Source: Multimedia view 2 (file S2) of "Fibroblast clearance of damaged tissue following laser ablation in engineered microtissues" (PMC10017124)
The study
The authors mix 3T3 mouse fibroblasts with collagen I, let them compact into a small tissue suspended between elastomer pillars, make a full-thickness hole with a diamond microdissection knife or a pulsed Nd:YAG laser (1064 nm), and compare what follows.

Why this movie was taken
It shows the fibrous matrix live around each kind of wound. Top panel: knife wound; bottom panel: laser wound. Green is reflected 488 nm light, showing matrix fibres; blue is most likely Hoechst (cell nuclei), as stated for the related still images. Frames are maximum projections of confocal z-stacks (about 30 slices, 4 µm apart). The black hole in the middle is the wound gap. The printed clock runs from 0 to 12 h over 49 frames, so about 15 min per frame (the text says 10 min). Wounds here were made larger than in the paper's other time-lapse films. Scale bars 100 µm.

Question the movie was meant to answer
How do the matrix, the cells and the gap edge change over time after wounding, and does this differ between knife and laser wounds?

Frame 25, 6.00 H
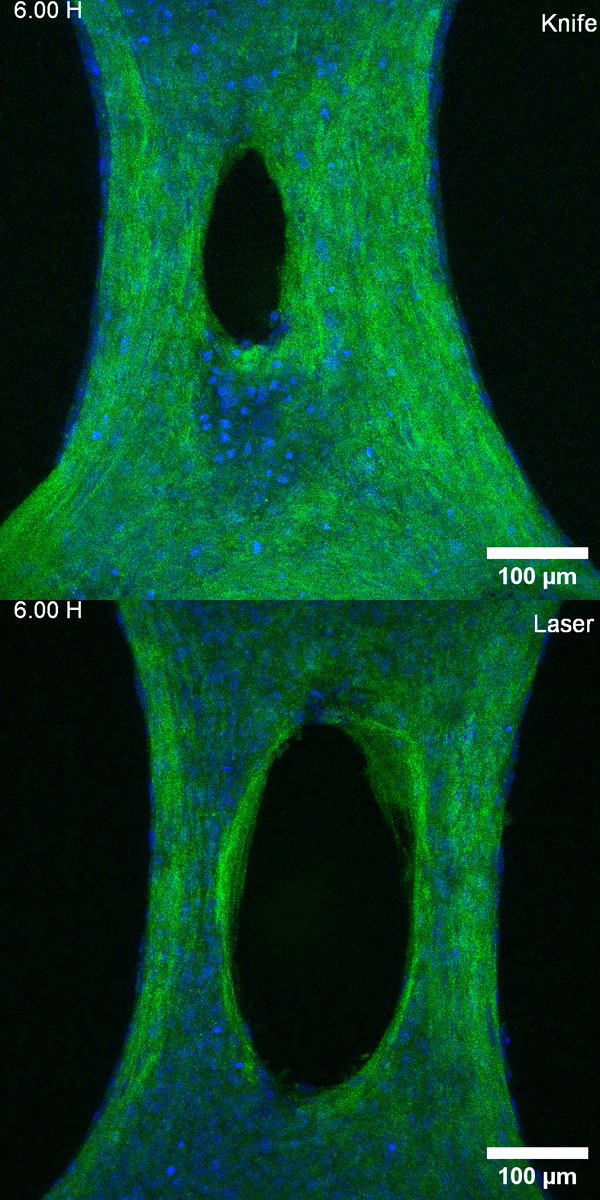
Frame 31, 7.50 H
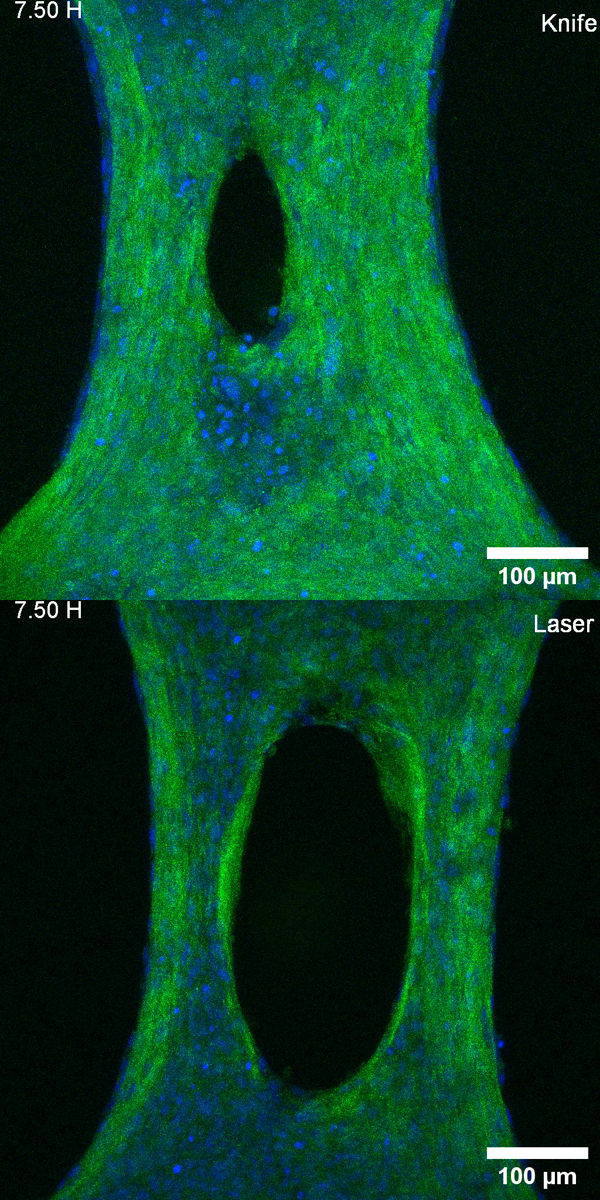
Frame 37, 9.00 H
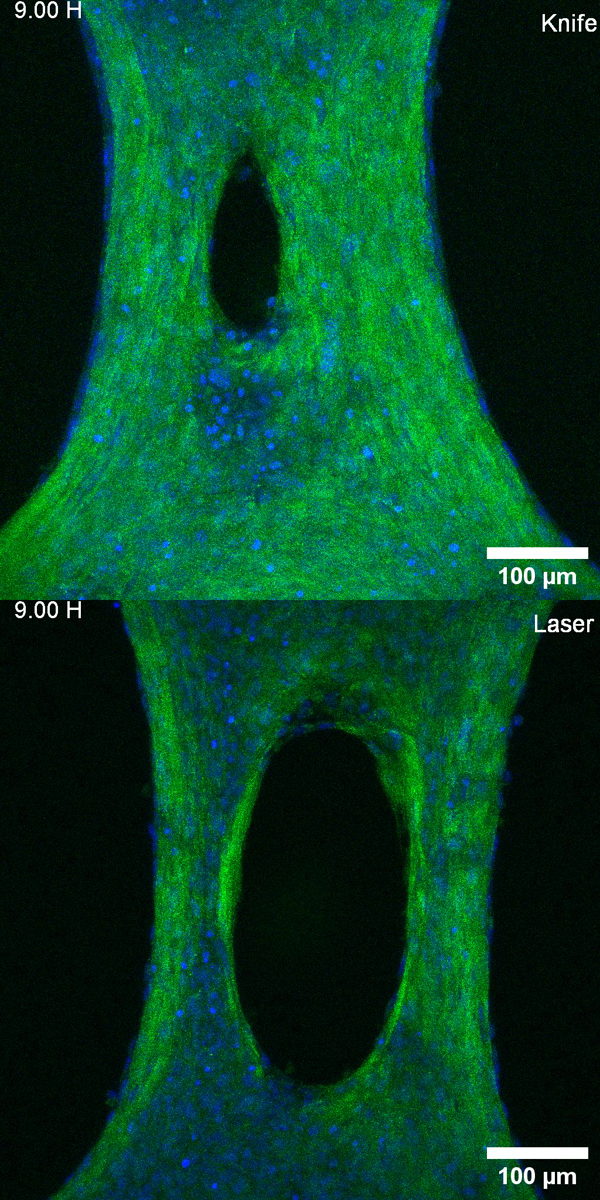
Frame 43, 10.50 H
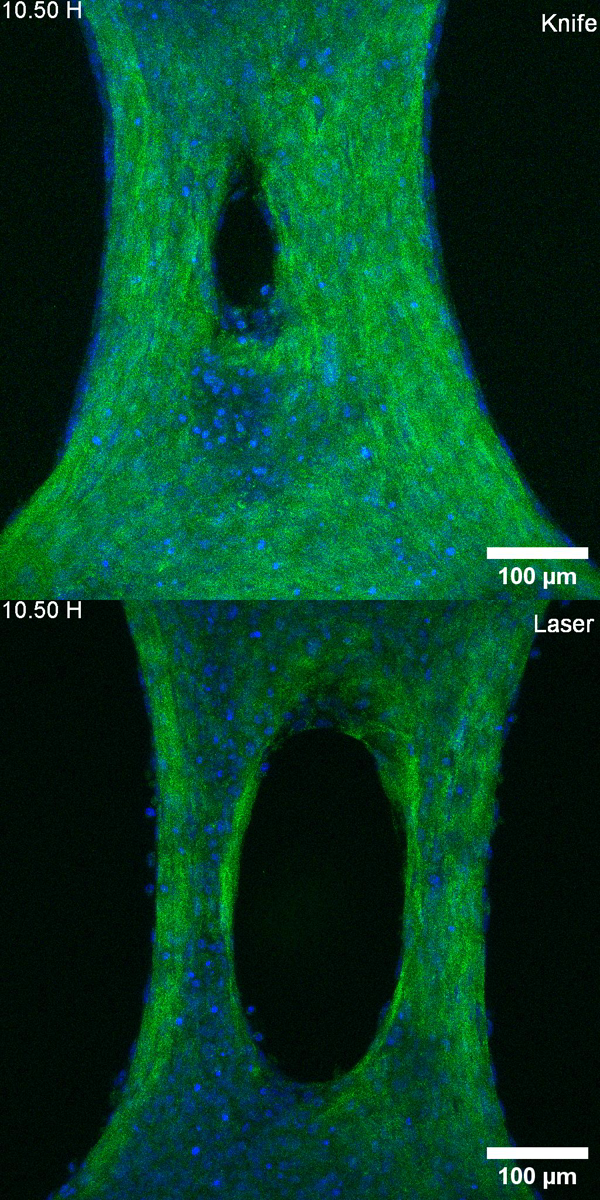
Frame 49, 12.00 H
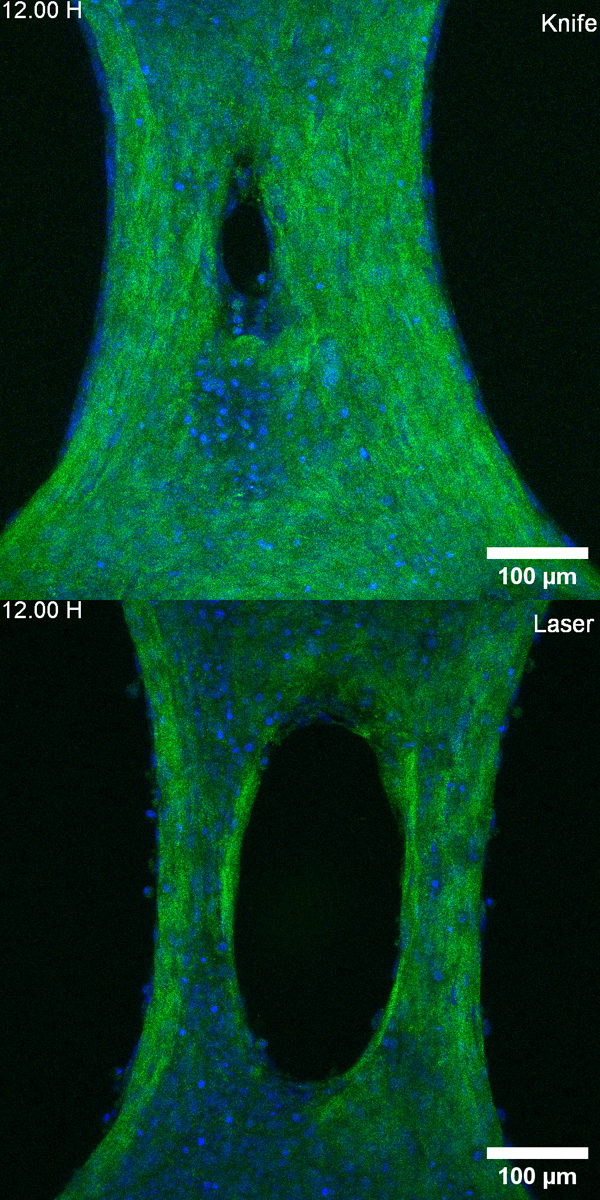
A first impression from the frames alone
Cells fill a strip in front of the old collagen, but their source is not visible. Seen: a few nuclei lie in front of the compacted fold at about 6 h. By 10.5-12 h the fibre-poor strip is tens of µm deep and holds roughly twice as many nuclei. The fold stays in place between the strip and the dense cluster behind it, and I see no clear stream of nuclei crossing the fold. Inference: cells could slip over or under the fold at another depth, arrive along the two side rims, or divide in place. Each route gives a different picture of what limits closure. Work cited in the notes describes a cell-deposited fibronectin scaffold in knife wounds, but not where the pioneering cells come from.

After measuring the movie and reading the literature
Few of the new strip's cells can be traced
In one knife wound, a collagen-poor strip with a few nuclei grows in front of the old collagen; one nucleus clearly passed the old collagen and others came along its sides, but 4 of the last 8 nuclei could not be traced, and filling without collagen is already known in this tissue.

Three tests this question needs cannot be run on the file: depth, viability and division. One that could be run, tracing the final nuclei to their origin, succeeded only in part: of the 8 nuclei in the strip at the last frame, 1 starts behind the fold at its left side, 1 is first detected at the left shoulder of the fold, 2 start on the flanks (one with ambiguous links), and 4 first appear inside the strip. The first reader is therefore right that most sources are hidden, but wrong that no passage is visible.

The strip itself is real. Its depth grows from about 9 px at f25 to 46 px at f49, and its nuclei from 4 to 8, or 2 to 4 at a stricter threshold. These are small counts with a dip at f29, and the dye brightens throughout. The fold is not still: its front advances about 26 px from f13 to f49.

One nucleus passes the fold clearly in projection. It sits 24 px behind the front until f13, reaches it at f33 and is 13 px ahead at f37. Between f13 and f37 it moves 49 px, against a median of 19 px, and at most 28, for nine surrounding fibre patches; the fibre tracker recovered a known added drift of 36 px as 33.5 and 35.8. Afterwards its Hoechst signal fades by half, so its later path is not used, and it is not among the final 8. A second nucleus goes from 16 px behind to 6 ahead, but about half of that is tissue motion. These are 2 of 8 bright nuclei near the fold at f14.

What this does not show is whether cells went through, over or under the fold, whether the cluster cells are alive, or whether the untraced 4 divided, were unmasked or came by other routes. The source paper shows dead cells at knife-wound ends, so some compact nuclei may be dead.

The behaviour is largely known. The 2016 study of this model reports tangential movement at the edge, radial movement further back, and late filling of the gap without collagen on fibronectin, with closure intact when proliferation is blocked. A later tracked model agrees in order. The source paper prints this tissue with the strip visible at its 8 h panel, without comment; that panel matches movie clock about 9.6 h and carries a scale bar twice the movie's, so absolute sizes and times are uncertain. The other wound end also gains a strip with nuclei, so the cluster is not required. The other movie cannot test this. What is left as new is one nucleus in one tissue.

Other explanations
1) Collagen layer sliding out from another depth: strip mean green 63-71 after f25 against a band peak of about 132-160, and nucleus 17 outran fibres. 0.07 as main cause.
2) Nuclei already there and unmasked: not for the tracked nuclei, but 4 of 8 final nuclei first appear inside the strip and are mostly dim (LoG 25-47), as dye uptake, a depth change or lost tracking would also give. 0.15 as main cause.
3) Division in the strip: no clear mitosis seen, but frames are sparse and 4 starts are inside the strip. 0.12 as main cause.
4) Passive carriage of dead cells: Fig. 1(c) shows dead patches at knife-wound ends. Unlikely for nucleus 17 up to f37; for nucleus 80 about half its motion is tissue motion. The fading of nucleus 17 could be death, depth or tracking loss. 0.2 for some nuclei.

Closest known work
PMC4799373 (opened; Nat Commun 2016), nearest: same NIH-3T3/collagen model and knife injury; tangential movement at the edge, radial movement further back, about 10 h of collagen contraction, then filling without collagen on fibronectin; aphidicolin leaves closure intact. Left as new: only that single nuclei pass a folded collagen lip, one clear case.
PMC7817247 (opened): H2B-tracked fibroblasts circle the edge, then move inward on their own matrix; other cells, days not hours.
PMC10017124 (source, opened).

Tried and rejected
The strip count over x 215-285 leaked into the cluster, so x 228-278 was used. The single-patch fibre displacement of 13 px for nucleus 17 was replaced by nine patches (median 19-22). Its track after f37 is no longer relied on. Track 201 jumps falsely at f47 and track 130 has ambiguous links. Micrometres and hours dropped because Fig. 3(c) and the movie disagree.

